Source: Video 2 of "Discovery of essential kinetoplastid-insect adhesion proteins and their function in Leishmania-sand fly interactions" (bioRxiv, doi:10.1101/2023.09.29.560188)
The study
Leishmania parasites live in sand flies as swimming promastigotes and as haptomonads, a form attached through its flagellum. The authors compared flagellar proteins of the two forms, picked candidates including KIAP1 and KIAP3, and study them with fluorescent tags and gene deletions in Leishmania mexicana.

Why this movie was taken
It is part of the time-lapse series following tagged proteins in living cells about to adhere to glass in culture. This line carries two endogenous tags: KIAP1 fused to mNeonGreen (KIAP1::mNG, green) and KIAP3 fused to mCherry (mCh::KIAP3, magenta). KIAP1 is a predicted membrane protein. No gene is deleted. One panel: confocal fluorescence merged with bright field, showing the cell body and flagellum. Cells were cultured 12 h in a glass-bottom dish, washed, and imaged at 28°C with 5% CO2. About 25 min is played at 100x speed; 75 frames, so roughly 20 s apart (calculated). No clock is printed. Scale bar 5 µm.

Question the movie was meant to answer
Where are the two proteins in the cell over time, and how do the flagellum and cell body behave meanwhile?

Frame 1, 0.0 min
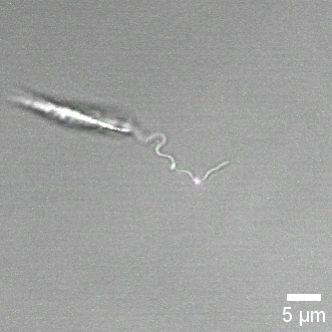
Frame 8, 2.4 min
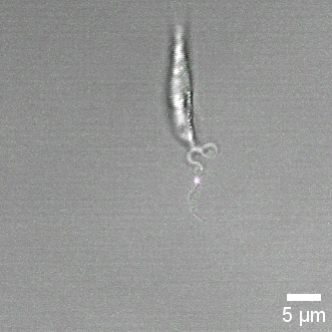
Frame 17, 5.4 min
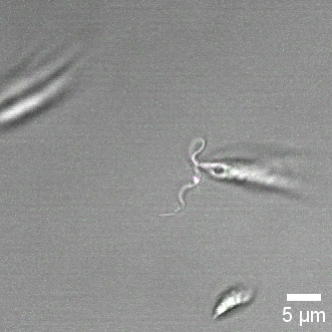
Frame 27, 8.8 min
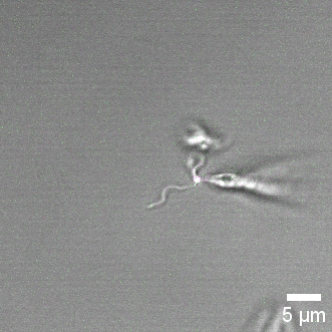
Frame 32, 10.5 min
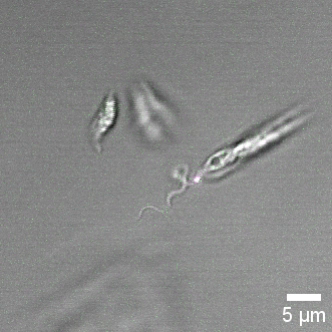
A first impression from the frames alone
The flagellum creeps through a KIAP3 contact that stays fixed on the glass. Frames: the spot keeps its place while the flagellum beyond it lengthens from about 5.7 to 9.6 µm. The swelling that began about 4 µm on the body side passes to the tip side at 3-4 min. Both changes give about 4 µm in 5 min, near 0.8 µm/min. Inference: the KIAP3 patch is not permanently locked to the axoneme beneath it, so the contact slips, or loses its distal edge while gaining a proximal one. Known: intraflagellar transport typically moves at µm per second, so continuous transport-driven gliding at full speed is unlikely. Stick-slip driven by the beat or treadmilling of the patch fit better. The background does not say how a plaque linked to internal filaments could move along the flagellum.

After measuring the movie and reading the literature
Parasite reels its flagellum through a fixed anchor
In three of three filmed cells that stuck partway along the flagellum, the anchor spot stayed still on the glass while more flagellum appeared beyond it and less remained on the cell side; the authors already describe this, and the cause of the movement is untested.

Said first: the test that would prove the axoneme slides under the patch, a mark on the axoneme, cannot be made with these movies. What can be shown is a shift of flagellum length from one side of a fixed contact to the other, and that holds in 3 of 3 cells that stuck partway along the flagellum, one per movie.

In this movie the KIAP3 spot hardly moves in frames 1-17. The free segment beyond it grows from 5.2 to about 8.8 µm. The rate is 0.77 µm/min on the 20 s clock and about 0.7 on the 22.5 s clock implied by the paper's figure. Moving all hand-placed points at random leaves 0.54-0.85 µm/min, and straight-line distance rises too. Meanwhile the cell side, without its loop, falls from 6.6 to 2.2 µm, and the two together stay at 12.2 ± 0.9 µm. Video 1 goes from 4.5 to 14.2 µm on the tip side, Video 3 from 3.7 to 9.6 µm. Video 3's cell side first rises before it falls, and one tip reading drops. Video 4 attaches at the base and cannot test this.

A swelling starts 4.1 µm on the cell side and ends about 1 µm on the tip side. It is a weaker mark than it first seemed: its distance to the tip falls from 9.0 to about 7.8 µm, and it moves faster than the segment grows, so it may be a membrane bleb with some movement of its own. The reader's equal rates for both are therefore not confirmed.

The idea that early contact is not locked to the flagellum is well supported. The preference for beat-driven slip or treadmilling over transport is untested. Bleaching showed no KIAP1 recovery, in attached flagella.

None of this is a new phenomenon. The source states that the point stays fixed 'whilst the flagellum moved freely', cites this movie and shows this cell in Extended Data Fig. 3a. The authors' 2023 paper had already written that the attachment region 'appeared to slide along the length of the flagellum'. What remains is a rate and one crossing mark.

A later event may be worth more. The loop changes sides between frames 29 and 30 with its contour unchanged, and the contact is never seen on it. The contact may have changed limbs at the neck. That is one event in one plane, where overlap could mislead. Also, the 12 and 15 min panels of Extended Data Fig. 3a appear exchanged.

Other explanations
1) Projection or focus artefact (0.05). For: tip faint and out of plane in several frames; only one focal plane. Against: rise survives 2 px jitter and straight-line distance; cell side falls; swelling changes sides; other two cells agree.
2) Tip elongation (0.02). Against: swelling-to-tip length falls, not rises; the swelling crosses.
3) The swelling is a membrane bleb with its own movement, so not an axonemal mark (0.35). For: bulges sideways, its speed exceeds the tip segment's growth, and swelling-to-tip falls from 9.0 to about 7.8 µm. Against: near 7.7 µm for the last 12 min. If true, net slip still rests on the two segment lengths.
4) Patch treadmilling versus slip of a stable patch: not separable. FRAP shows no KIAP1 recovery over 5 min, against fast exchange, but in attached flagella and of KIAP1, not KIAP3.

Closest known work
Nearest: PMC10195081 (Yanase 2023, eLife; opened). In 8 videos, 10 cells, stage 3 has cells fixed to a point 'while the attachment region appeared to slide along the length of the flagellum'; loops in 7 of 10. Same phenomenon. Left as new: a rate and a swelling seen changing sides, in one cell.
PMC11322530 (published source; opened): same sentence as the preprint.
PMC13416946 (KIAP4; opened at search terms): initial and stable adhesion points; sliding not addressed there.
PMC11520290 (Crithidia; opened at search terms): adhesion near the base, then shortening; no slide in the passages read.
PMC3679542 (Chlamydomonas gliding; opened at search terms): analogous pull through adhered transport trains, much faster, other organism.

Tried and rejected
Stage drift: rejected, spot fixed in frames 1-17; later it sits up to about 5 px lower, which is outside the claim. Repeated frames: none, successive differences 5.5-10.8. Tracing bias: jitter and straight-line checks keep the rise. Strict constancy of swelling-to-tip: not upheld. Full flagellum length in frames 1-4: not measurable, proximal part out of focus. Patch edges: not resolvable. Literature searches gave no measured slip rate for trypanosomatid adhesion among the results seen.

